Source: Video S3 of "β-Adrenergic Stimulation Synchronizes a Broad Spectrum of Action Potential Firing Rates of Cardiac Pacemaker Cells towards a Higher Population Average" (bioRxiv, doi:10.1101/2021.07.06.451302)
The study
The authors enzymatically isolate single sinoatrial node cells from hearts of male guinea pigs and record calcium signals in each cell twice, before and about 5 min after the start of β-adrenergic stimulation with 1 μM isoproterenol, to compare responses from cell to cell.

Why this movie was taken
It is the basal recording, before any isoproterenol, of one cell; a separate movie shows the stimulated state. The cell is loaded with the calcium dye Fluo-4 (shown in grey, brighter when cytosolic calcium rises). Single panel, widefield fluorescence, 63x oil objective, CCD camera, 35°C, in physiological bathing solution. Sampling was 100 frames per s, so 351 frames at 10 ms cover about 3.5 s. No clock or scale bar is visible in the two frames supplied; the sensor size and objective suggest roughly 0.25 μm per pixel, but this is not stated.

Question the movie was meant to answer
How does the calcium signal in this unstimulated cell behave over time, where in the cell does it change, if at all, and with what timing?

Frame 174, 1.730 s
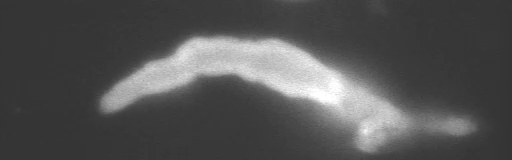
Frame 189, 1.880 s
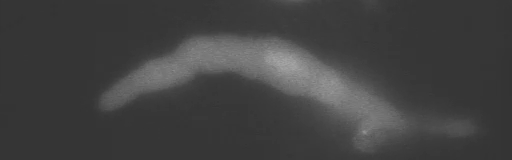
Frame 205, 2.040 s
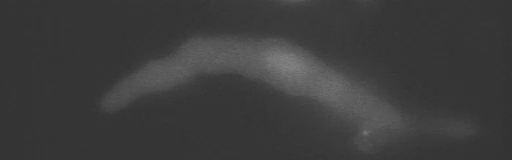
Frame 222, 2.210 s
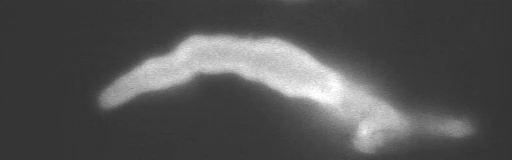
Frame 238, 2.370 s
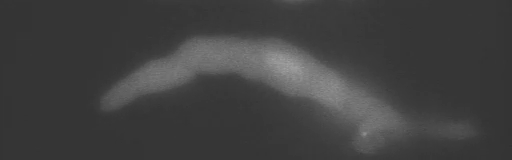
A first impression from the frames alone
A curved calcium rim closes off the body's end, as if a second cell or a membrane fold abuts it, yet both sides beat together. Frames: early in the upstroke the bright submembrane rim turns across the cell's width and outlines the body as a nearly closed contour. The stretch beyond it is dimmer and blurrier, with a diffuse halo on its outer side. The notes find that it peaks 10-20 ms later. By 1.80 and 2.30 s the step has softened. Knowledge: calcium entry and coupled release start at membranes, so a transverse rim implies membrane there. Inference: this may be two electrically coupled node cells, or a cell and an overlapping fragment, rather than one isolated cell. That would matter to a cell-by-cell study because coupling alters rate and its variability. A fold, or a tilted and overlapping part of one cell, remains possible.

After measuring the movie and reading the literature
A bright line crosses one pacemaker cell
At the start of each of seven beats in one isolated heart pacemaker cell, a bright calcium line crosses the cell near one end, but the movie does not show whether it is a fold, an overlap, a hotspot or the border with a second cell.

What cannot be answered comes first. There is no membrane stain, depth stack, nuclear stain or coupling test, so neither a fold nor a second cell can be shown from this movie. The one membrane-like test available was inconclusive.

Calcium in a pacemaker cell rises first beneath its surface and later in its core, so an early upstroke frame outlines the cell. Here the outline also seems to turn and cross the cell near its right end. The line is visible at the start of 7 of 7 beats, not only in the three frames named. A cut through the middle of the crossing gives a raw brightness step of about 22% in 7 of 7 beats and in 5 of 5 beats of the isoproterenol movie of apparently the same cell. Seven other positions in the basal movie gave at most 4 positive beats of 7. The bright line is therefore real.

Whether it rises earlier than its surroundings, as a membrane should, is not established. Divided by its own peak, the contrast falls to 0.036, positive in 6 of 7 beats, and control positions come close. In early-minus-late maps the crossing is far fainter than the side rims. My first draft quoted larger values from the bright lower corner; I have withdrawn that use.

The late peak on the far side is not a junction delay. Far stretch and inner body lag the rim corner by 2.3 and 2.0 ms, and cycle lengths agree within 5 ms over six intervals.

Focus alone is unlikely: in the isoproterenol movie the right segment is sharp and the line persists, while the defocused arm of another cell (S5) lacks it. Of four cells opened, only this one has a closed crossing line.

I favour an overlapping or folded part of one cell (about 45%), since stacked layers would add light without changing timing. A hotspot with a thickness or focus step comes next (30%); the rim's corner is the brightest pre-upstroke spot in 3 of 7 beats, though not in the other 4. A coupled cell or fragment is possible (25%): the outline is nearly closed. But the slower far-side decay is not specific, because the left body decays similarly in the basal movie, and no second nucleus was identified.

The paper plots only whole-cell traces for this cell and, in the passages read, discusses no boundaries; Figure S2 shows bent cells with end lines as typical. The nearest opened paper describes peripheral releases in such cells. What is new is one unexplained line in one cell. It says nothing about the other 165 or so.

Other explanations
1) Two coupled node cells, or a cell plus live fragment: about 25%. For: nearly closed body outline, separate far core, notched outline in S4, slower decay beyond (dF left at +100 ms 0.54-0.58 of peak against 0.45-0.50 at the rim corner in S3; 0.81-0.86 against 0.56-0.61 in S4). Against: S3 left body also keeps 0.49-0.55, so the decay difference is not specific, and S4 is confounded by motion; no second nucleus identified; no independent beat (0 of 6 intervals). Neutral: synchrony cannot exclude coupling at 10 ms per frame.
2) No crossing surface: a release hotspot plus thickness or focus step: about 30%. For: normalised timing is not distinct; the rim's lower corner holds the brightest pre-upstroke spot in 3/7 beats (the other 4/7 are elsewhere) and is the brightest early site; S1 shows a partial hook beside a blurred arm. Against: the mid-crossing itself, away from the corner, is bright in 7/7 and 5/5 beats; S5's defocused arm has no such line (2/5 beats positive, mean -3%).
3) Noise, saturation, duplicates or display: <1%.

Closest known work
Nearest opened: PMC5612473 (same group, guinea pig node cells, same type of 2D camera): most local releases lie along the periphery, beneath the sarcolemma. Same: submembrane calcium. Left as new: one cell with a bright transverse line, not described in the passages read.
PMC11592670 (opened): peripheral release units in rabbit node cells reflect surface geometry; structure and modelling, no live boundary in passages read.
PMC5500000 (opened): 2D release detection in single node cells; no overlap or pair question in passages read.
Not opened, search results only: PMC3997424, PMC9750028 (node coupling models), PMC12970497 (ventricular cell pairs).

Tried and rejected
First draft's claim that the crossing rim survives peak normalisation: withdrawn; that measurement was at the rim's lower corner, and the mid-crossing test overlaps controls. Max-picked contrast: upward biased, positive at several control sites too, so only fixed-position values are used. Boundary conduction delay: rejected. Independent rates: none in 6 paired intervals; one tail list missed a beat and was not used. Saturation and duplicates: rejected. Second nucleus: late spot beyond the rim, but dF/F0 4.1-4.3 without the dip of the body's presumed nucleus; not established. Slower far-side decay as evidence for a second cell: not specific. Alignment of beats 0-2 shifted up to 10 px, so averaged maps use beats 3-6.

